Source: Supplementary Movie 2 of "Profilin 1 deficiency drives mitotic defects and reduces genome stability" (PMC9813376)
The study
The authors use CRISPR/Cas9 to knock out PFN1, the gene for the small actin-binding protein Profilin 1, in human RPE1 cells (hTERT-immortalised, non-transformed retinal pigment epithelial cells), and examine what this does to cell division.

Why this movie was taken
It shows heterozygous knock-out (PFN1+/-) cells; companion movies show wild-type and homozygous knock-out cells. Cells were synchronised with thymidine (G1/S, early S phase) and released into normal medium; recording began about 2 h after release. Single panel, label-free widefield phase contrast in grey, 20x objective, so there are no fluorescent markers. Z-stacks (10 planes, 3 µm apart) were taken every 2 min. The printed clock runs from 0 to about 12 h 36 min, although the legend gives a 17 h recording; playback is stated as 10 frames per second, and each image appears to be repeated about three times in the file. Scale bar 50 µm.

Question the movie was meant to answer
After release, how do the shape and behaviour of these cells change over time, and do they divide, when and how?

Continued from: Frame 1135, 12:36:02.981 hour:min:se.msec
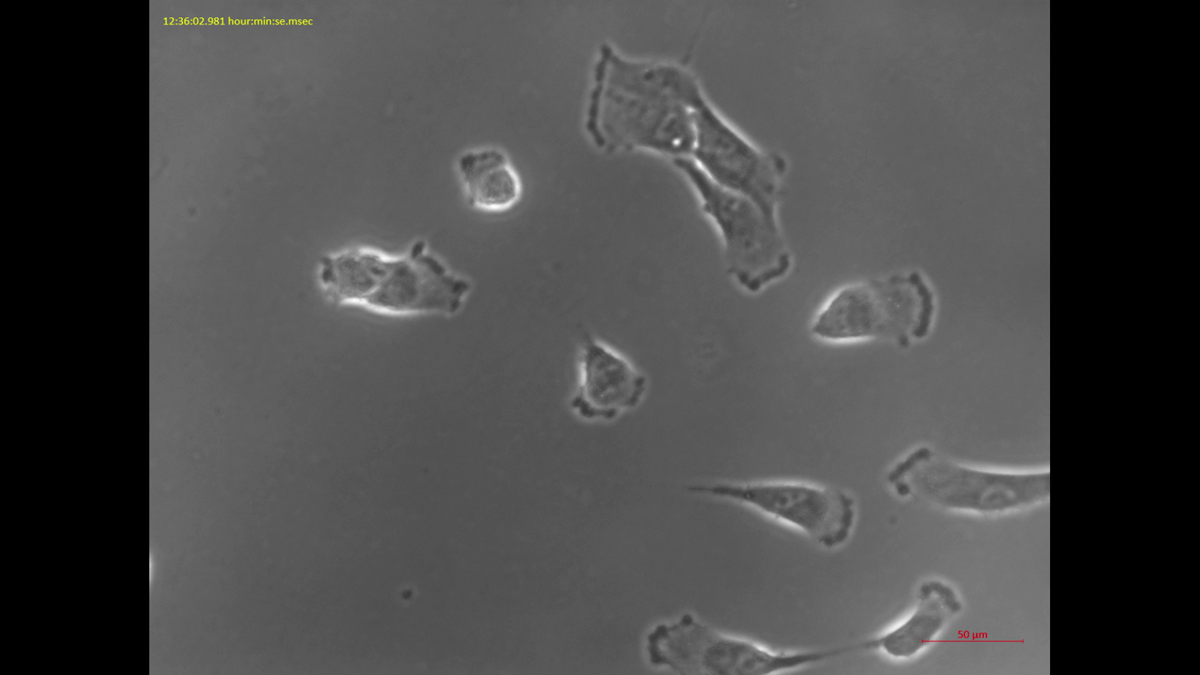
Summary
PFN1+/- RPE1 cells use one actin system for crawling and dividing, and their probably reduced Profilin 1 supply can still support both. From clock 0, flat cells ruffle, migrate, and make and break contacts. Their fronts often advance while their rears stay anchored, until the tails snap forward, probably through myosin contraction and failing adhesions.

Two cells visibly divide. The first is flat at 2:40, nearly spherical by 3:04 and furrowed by 3:08. It re-spreads as a broad mass whose furrow is obscured, then two opposing fronts stretch a waist that breaks between 4:52 and 4:56. The second begins rounding around 7:48, is nearly spherical from about 8:00, shows a probable metaphase plate at 8:08 to 8:10 and furrows from 8:12. Its daughters flatten, crawl apart on a lengthening bridge and separate between 9:32 and 9:34, after which the leftover thread collapses.

From about 8 h onward more of the cell area is thick and haloed (about 10 to 13%, against 2 to 5% in the first three hours). Several cells round partly, keep a nucleus and a lamellipodium, and flatten again without furrowing. Contacting neighbours form dumbbells that resemble late cytokinesis. No further division is seen by 12:36.

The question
The movie answers this partly. After release the cells alternate between spreading, polarised crawling and rear recoil, and two divide, about 5 h and 10 h after release. In the companion wild-type movie most divisions fall about 6 to 8 h after release, so few PFN1+/- cells here divide on time and the second division is late. When a cell does divide, rounding to furrow takes about 20 to 25 min, within the roughly 15 to 30 min of the wild-type cells. The deficit thus seems to lie more in how many cells reach full rounding than in how fast these two completed it. Physical separation followed about 110 and 80 min after furrowing, as the daughters crawled apart. In the first division, furrow regression followed by traction splitting is not excluded.

The later half-rounded cells are the main ambiguity. Recoil after losing an anchor explains many, but the authors' legend reads the cells after 8 h as struggling or failing to round up for division, and without a chromatin marker the two cannot be separated. Two divisions in a sparse field that cells leave cannot give a failure rate, and the file stops short of the stated 17 h.

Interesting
1. Daughter migration may help complete division. The second bridge stretched steadily, and most of the thread stayed with the sister, suggesting an off-centre break. The pulling is clear, but its role is not: bridge tension delays abscission in HeLa cells, whereas RPE1 cells can split by traction when cytokinesis fails (PMC9730121). Tubulin, CEP55 and ESCRT-III imaging, with daughters confined on micropatterns, would distinguish abscission from tearing.

2. Partial rounding could be stick-slip recoil or aborted mitosis. One cell's tail snapped forward repeatedly at roughly 20 to 30 min intervals, whereas a field-edge cell stayed round and haloed for about 25 min before flattening. In other cells partial loss of adhesion alone rounds interphase cells by a similar actomyosin route (PMC10165398). H2B and cyclin B1 reporters with paxillin imaging, in PFN1-rescued and unrescued cells, would separate them.

3. The giant cell at the start held several clustered nuclear outlines and left the field undivided. It may reflect earlier cytokinesis failure, but fusion, a lobed nucleus or overlap are possible, so my confidence is low to moderate. DNA and membrane markers, with lineage tracking from before the block, would settle its origin.

